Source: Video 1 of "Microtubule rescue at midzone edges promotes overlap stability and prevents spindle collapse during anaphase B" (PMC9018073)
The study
The authors film mitotic spindles in living Schizosaccharomyces pombe during anaphase B, measure growth and shrinkage of spindle microtubules from kymographs, and ask how microtubule growth and sliding are coordinated.

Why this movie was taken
It shows how a kymograph is built from one live recording. The cell, apparently otherwise wild-type, expresses Alp7-3xGFP (TACC orthologue; marks spindle pole bodies and microtubule plus ends) and Sid4-GFP (marks spindle pole bodies). Both are GFP, shown in white. Structured illumination microscopy, 27 °C; maximal projections of 5 planes 0.5 µm apart, one every 4 s for 15 min. Top left: the movie, clock in min:s, scale bar 2 µm. Bottom left: the same images with the fitted spindle trace (second order polynomial) in green. Right: the kymograph, filled in from top to bottom as the movie runs; time is vertical (bar 5 min), position along the spindle horizontal (bar 2 µm).

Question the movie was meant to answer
Can individual microtubule plus ends be followed in the anaphase B spindle, and how do they and the poles move over time?

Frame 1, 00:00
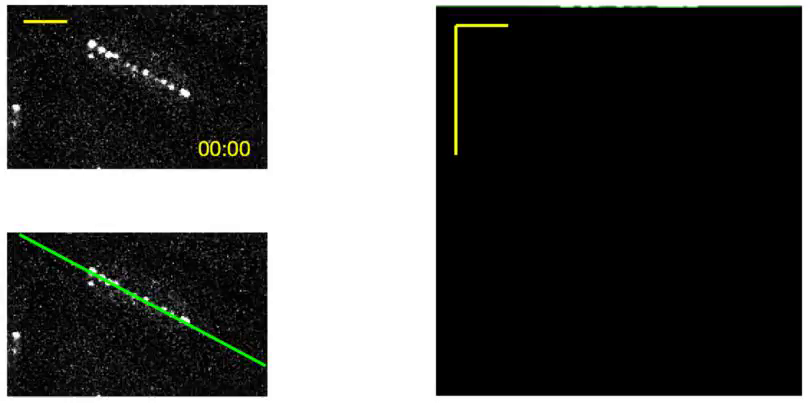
The fission yeast spindle is a slender bundle of microtubules inside a nuclear envelope that stays largely intact through mitosis. Microtubules grow from a spindle pole body at each end, and their plus ends interdigitate in an antiparallel midzone. From other work, Ase1 crosslinks this overlap, motors such as the kinesin-5 Cut7 and kinesin-6 Klp9 slide the two halves apart, and CLASP (Cls1/Peg1) promotes rescue. Sliding alone would use up the overlap, so plus ends must grow as the poles separate, and how the two are matched is the question here. Sid4-GFP marks the poles, while Alp7-3xGFP, which works with the XMAP215-family polymerase Alp14, marks poles and plus ends.

The spindle already spans roughly 5 µm pole to pole, longer than a typical metaphase spindle of 2–3 µm and well short of full elongation, so it is probably in early anaphase B. The outermost bright spots are presumably the poles. Several dimmer Alp7 puncta are strung between them, likely plus ends of individual microtubules or small groups, spread along much of the spindle rather than confined to its centre. A spot beside one pole, off the axis, may be an astral microtubule tip. One time point cannot show which ends are growing or shrinking; the kymograph has only its first line.

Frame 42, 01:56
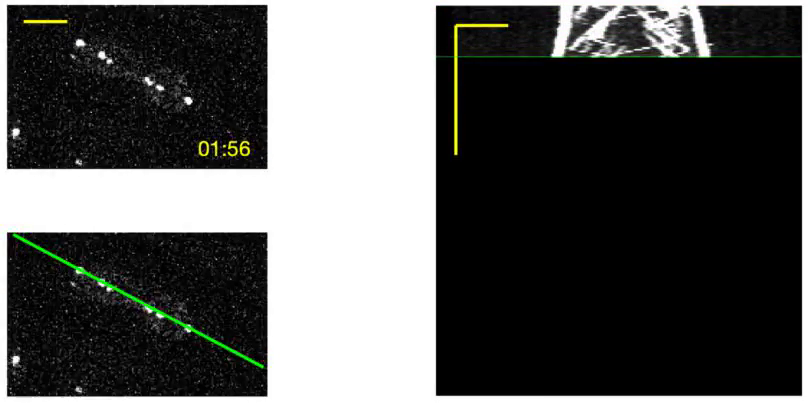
The spindle is elongating while its plus ends keep turning over. The poles move from roughly 4.9 to 5.7 µm apart, about 0.4 µm/min, and the kymograph shows both pole tracks diverging smoothly, as expected if motors slide the antiparallel halves apart.

The Alp7 puncta now resolve into tracks. Several slow diagonals diverge from mid-spindle toward the two poles at about 1–1.5 µm/min relative to the spindle centre. They are most simply read as microtubules from each pole growing toward the opposite one, faster than the poles separate, and this would leave the present gap between two groups of puncta. One such end comes close to a pole by about 01:40, so at least one microtubule nearly spanned the spindle; a faint fast track back toward the centre then suggests that it shrank. Faint, much faster tracks also cross the middle near 00:25 and 01:40, each in a few time points. Their speed suggests plus ends shrinking back toward their own pole after catastrophe, though polarity is inferred and crossing tracks could be misjoined.

If so, the overlap is still long, and individual ends are switching state while sliding stays steady.

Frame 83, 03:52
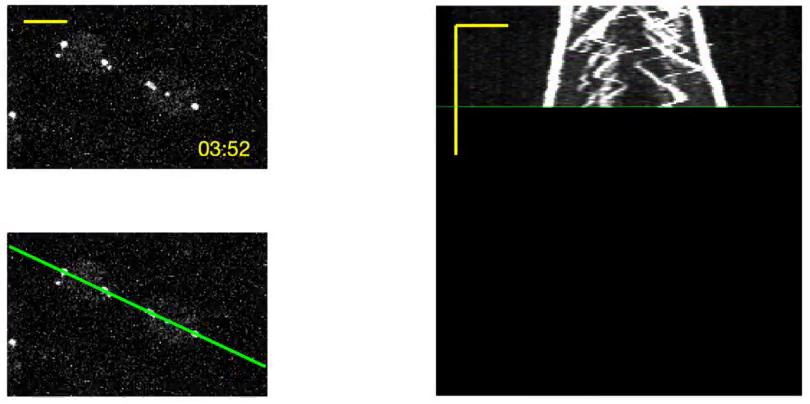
Individual plus ends now switch between growth and shrinkage, while the poles keep separating smoothly, from about 5.7 to 6.6 µm, near 0.5 µm/min. One Alp7 track reaches the far pole at about 02:25, so at least one microtubule probably spanned the whole spindle; a faint fast return track suggests it then shrank.

Another end retreats quickly to near the spindle centre at about 02:00–02:12, stops there, and from about 02:20 grows poleward again at about 1.4 µm/min relative to the centre, best read as shrinkage ended by rescue in the midzone. Near 03:40 it turns back toward the centre, about 1.4 µm short of the pole, as expected for a catastrophe. In the other half, tracks zigzag: fast central excursions of a micron or less turn back poleward, again best read as rescue. This strengthens the earlier polarity inference. Repeated rescue, known to be promoted by CLASP, would preserve overlap while motors slide the halves apart.

Diffuse Alp7 signal now forms two clouds with a weaker middle, probably nucleoplasm as the nucleus becomes dumbbell-shaped.

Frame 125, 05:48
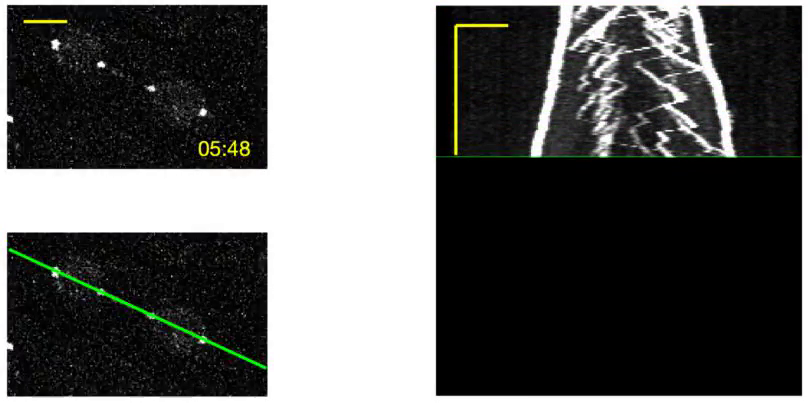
Plus ends in one half gather into a compact cluster about 1 µm from the spindle centre, while those in the other half still range from near the centre to the pole. Steady sliding takes the poles from about 6.6 to 7.3 µm apart. In the wide-ranging half, a plus end shrinks toward the centre at roughly 3 µm/min from about 03:55, stops near the centre by 04:15 and zigzags; another turns back near 04:50, retreats about 1 µm and resumes growth in steps. One long-lived end keeps growing at about 1–1.2 µm/min relative to the centre and reaches the pole by about 05:40, so long microtubules persist. In the clustered half, the tracks nearest the pole end at about 04:25, and the rest are short: each grows poleward by up to a micron, then jumps back.

The retreats that can be followed stop between the centre and about 1.2 µm from it. This zone is probably the antiparallel overlap, where CLASP recruited by Ase1 could promote rescue; neither is labelled here. The cluster also lies at the inner border of its nuclear cloud, now more clearly separated from the other. A forming nuclear bridge might therefore also restrict growth, but the envelope is not marked.

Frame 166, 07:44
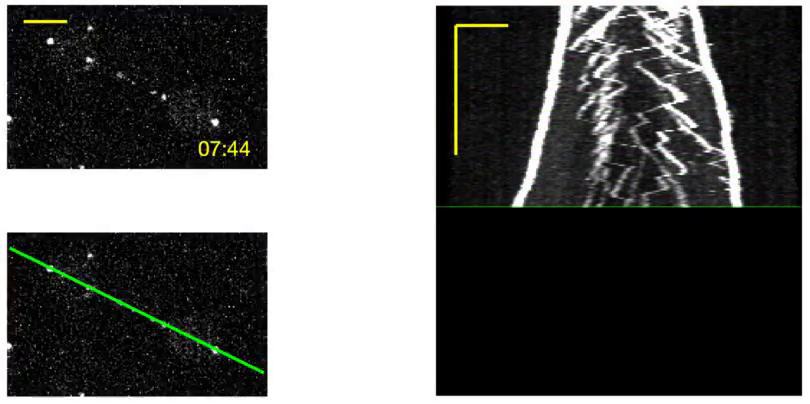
Plus-end growth is slowing between the separating nuclear clouds, while the poles continue apart from about 7.3 to 8.4 µm, at about 0.5–0.6 µm/min. Several Alp7 tracks there now run poleward at roughly 0.4–0.8 µm/min relative to the centre, against 1–1.4 µm/min for ends followed earlier, so growth comes closer to keeping pace with sliding. Reduced polymerase activity or confinement in a nuclear bridge could explain this; the dimmer tracks fit fewer Alp7 molecules per end or fewer ends per punctum.

Switching continues. One end turns back around 06:30, almost 2 µm short of the pole, and retreats to about 1 µm from the centre. Near 06:10, 07:10 and 07:25, other fast tracks, probably shrinkage, retreat to the spindle centre or within about 0.5 µm of it before slow poleward movement resumes, best read as rescue inside the overlap. The single cluster in one half has separated into several tracks, and the outermost puncta now lie nearly 4 µm apart.

An off-axis spot near one pole, visible from about 07:20 and moving away from it toward the cell middle, is probably an astral microtubule tip.

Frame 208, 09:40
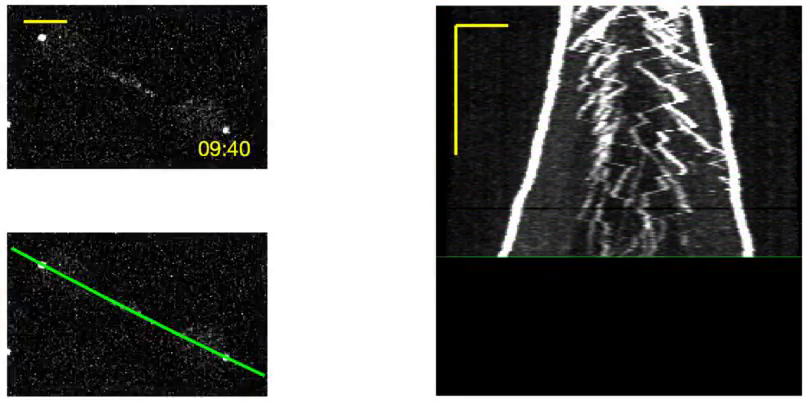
Plus ends are now drawing into a band around the spindle centre while sliding carries the poles from about 8.4 to 9.4 µm apart, still near 0.5 µm/min. At about 08:00 the outermost end in one half turns back about 1.8 µm short of the pole and retreats more than 1 µm in about 20 s; near 08:20 the outermost end in the other half also jumps back toward the centre. Slow movement then resumes in both halves, best read as shrinkage followed by rescue. Afterwards most Alp7 tracks stay within roughly 1.5 µm of the centre, slow and wavering. From about 08:50 to 09:20 one punctum on the axis sits at the inner border of a nuclear cloud, about 2.3 µm from the pole, but no track is seen to cross a cloud toward the pole.

One end drifts from one half across the centre at about 0.9 µm/min between 08:50 and 09:45, so some growth still outpaces sliding. An end that merely holds its place relative to the centre must still grow, at about half the elongation rate (0.25–0.3 µm/min), so for most ends growth and sliding are probably nearly matched.

Dimmer puncta could mean less Alp7 per end, fewer microtubules or bleaching. An off-axis spot beside the midzone from about 08:20 may be a cytoplasmic microtubule tip.

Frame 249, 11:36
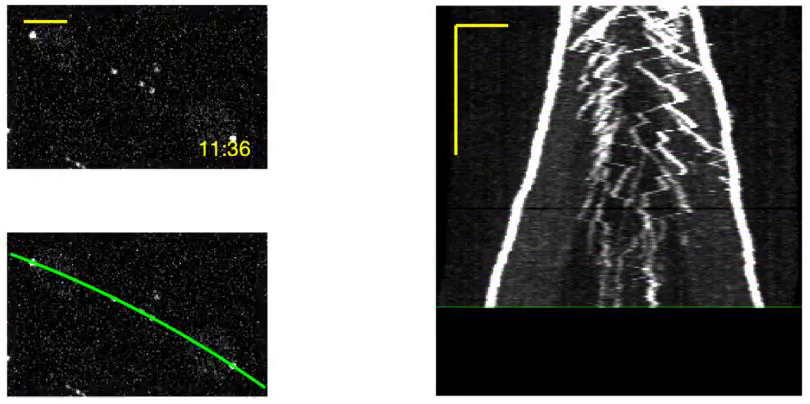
Plus-end growth and sliding now look closely matched: the poles separate from about 9.4 to 10.2 µm, near 0.4–0.45 µm/min, while the remaining ends hold nearly constant positions around the midzone. By 11:36 the kymograph shows about three tracks, the outermost less than 2 µm apart. The brightest, roughly 1 µm from the centre, wavers by only about half a micron or less. If its parent pole is the farther one, the end must grow at about 0.2 µm/min just to stay there. Long retreats are no longer visible, suggesting that shrinkage is absent or quickly rescued.

Fewer tracks probably reflect microtubule loss or ends bundling together. The bright track strengthens after about 10:10, so bleaching alone cannot explain the earlier dimming; more Alp7 may be loading there, or ends merging.

The spindle bows slightly from about 10:40, perhaps because a thinning bundle bends under compression. Off-axis puncta near the midzone are probably cytoplasmic microtubule tips.

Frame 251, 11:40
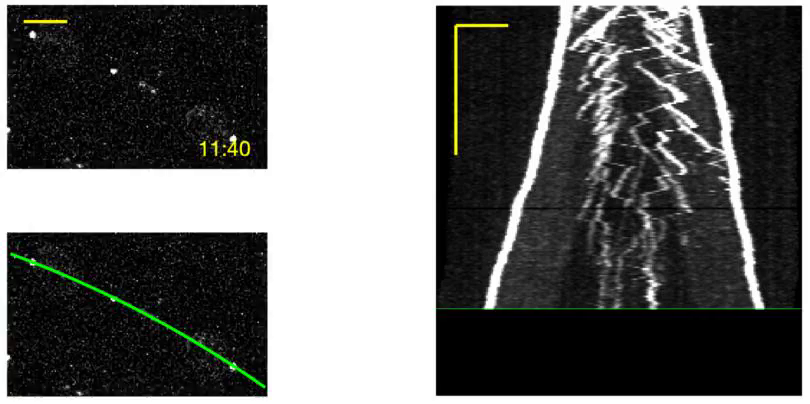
The midzone holds its arrangement over this single 4 s step. At about 0.4–0.45 µm/min the poles should separate by only about 0.03 µm, and an end growing at 0.2 µm/min should add about 0.015 µm, both too little to measure here. A plus end shrinking at the 3 µm/min or more seen earlier would retreat about 0.2 µm or more, so the unbroken continuation of all three Alp7 tracks argues that none of these ends began sustained fast shrinkage. This fits ends kept near the overlap by growth matched to sliding, but one time point is a weak test.

The Alp7 punctum about 1 µm from the centre looks brighter than 4 s ago, which is within frame-to-frame flicker and need not mean new loading. The off-axis spot beside the midzone is fainter and only just above the noise. A cytoplasmic microtubule tip could be shrinking or leaving the imaged planes, but dim puncta flicker this much between time points.

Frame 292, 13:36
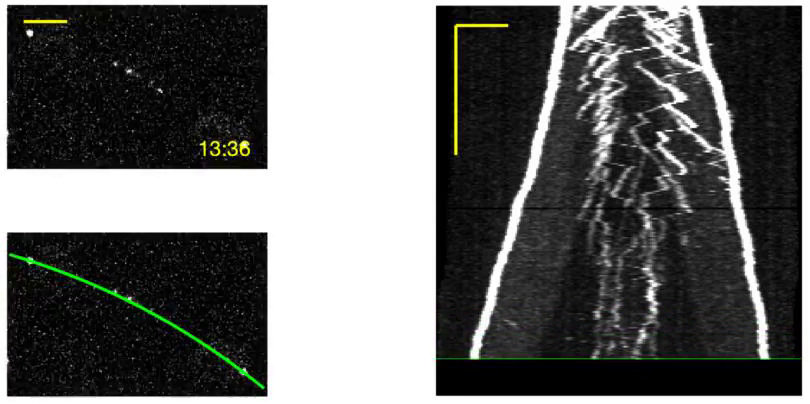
Plus-end growth and sliding no longer look equally matched at every end, although the poles keep separating at about 0.4 µm/min, from about 10.3 to 11.1 µm. From about 12:15 the strongest Alp7 track splits. Its bright branch steps about 0.3–0.4 µm toward the centre within some 10 s, then drifts further inward, ending about 0.6 µm away, while a dimmer branch stays 4.2–4.4 µm from the closer pole.

If both ends grew from the farther pole, the step would be a brief shrinkage, and the bright end has added almost no length since (about 6.2 µm throughout): it has probably paused, and sliding is carrying it inward. The dimmer end would be growing at roughly the sliding rate. An end growing from the nearer pole would also explain the bright branch.

No retreat like the earlier micron-scale ones can be followed, but brief faint signals across the midzone leave rapid switching possible. Near one pole, an off-axis tip moves away from the pole alongside the nucleus toward the cell middle, from about 0.6 to 1.5 µm between 12:00 and 12:30, probably a growing astral microtubule. The spindle bows further, consistent with compression of a thin bundle.

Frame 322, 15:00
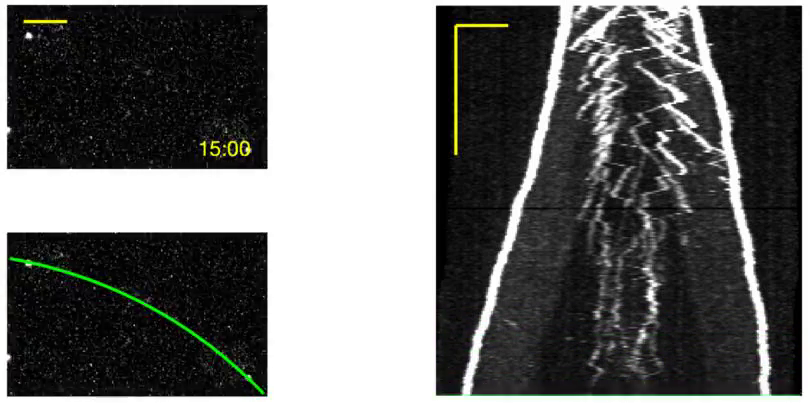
The anaphase B spindle is probably nearing disassembly, because its midzone plus-end signal fades while pole separation slows. The poles move only from about 11.1 to 11.4 µm apart, roughly 0.25 µm/min against 0.4 before. Switching continues until late: the outermost puncta on both sides of the midzone move inward by about half a micron, one near 13:50–14:05 and the other near 14:00–14:15. The first then drifts back poleward, best read as short shrinkage and, in that case, rescue. From 14:15 the remaining puncta dim, and two faint ends about 2 µm apart can still be made out until about 14:45; after that the midzone is close to noise.

The nuclear clouds hold their intensity over the same minute, so bleaching alone is unlikely. Either the overlapping microtubules are depolymerizing, leaving motors little overlap to slide, or Alp7 is leaving ends that remain. No track can be followed shrinking back to a pole, so disassembly is inferred; an end that loses Alp7 would shrink unseen.

The stronger bowing of the fitted trace is weak evidence for compression, since few midzone puncta now constrain it.

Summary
The anaphase B spindle lengthens as motors slide antiparallel microtubules apart, a mechanism known from other work, while plus-end growth replenishes the overlap. Here the poles separated from about 4.9 to 11.4 µm in 15 min, fairly steadily at 0.4–0.6 µm/min until late. Until about 06:00, Alp7-marked ends lay along much of the spindle. They grew poleward at roughly 1–1.5 µm/min relative to the centre and switched abruptly to faster retreat; tracks came to or close to a pole near 01:40, 02:25 and 05:40. Shrinkage often stopped between the centre and about 1.2 µm from it, best read as rescue. From about 06:00 to 08:00, as the nuclear clouds separated, many ends slowed to 0.4–0.8 µm/min. By 09:40 most were confined near the centre, and by 11:40 about three tracks held nearly constant positions, so growth and sliding were probably closely matched. After 14:15 the midzone Alp7 faded, reaching noise by about 14:45, and separation slowed to about 0.25 µm/min, probably as disassembly approached.

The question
Partly. The poles can be followed throughout: their tracks diverge smoothly and flatten near the end (15:00 kymograph). Many plus ends are also traceable, particularly between about 02:00 and 08:15, when slow poleward diagonals alternate with fast retreats (03:52 and 09:40 kymographs). Later tracks waver around the midzone (11:40), then fade before 15:00. Tracing is less certain where tracks cross or crowd, as in one half around 05:48, or dim. A punctum may contain several ends, fast retreats span few time points, and each end's parent pole is inferred. Growth and shrinkage speeds also need correction for movement of that pole. One cell cannot establish typical rates.

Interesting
First, ends slow and stop entering the nuclear clouds as these separate. The narrowing nucleus may restrain growth, or a timed change in polymerase activity may do so. Klp9 at the midzone is another candidate, since it can both speed and slow growth in vitro (PMC8205488). The timing is fairly clear, the cause is not. Mark the nuclear envelope, then block its constriction or reduce Alp14 or Klp9.

Second, sliding stays near 0.4–0.6 µm/min until about 13:00 while visible tracks fall from many to about three. In other cells, microtubules fall to about four per pole just before breakdown (PMC6468777), and more Klp9 makes spindles elongate faster (PMC6391065). Perhaps a few overlapping microtubules still carry enough motors. I am moderately sure of the steady speed, less sure of microtubule loss here, since Alp7 could leave or ends could merge. Label tubulin and Klp9, or count microtubules by electron tomography.

Third, the halves differ: around 05:48 one holds a compact cluster while the other has longer excursions. This could reflect unequal microtubule numbers, perhaps linked to old and new poles, or chance. Confidence is low. Compare many cells with pole age marked.

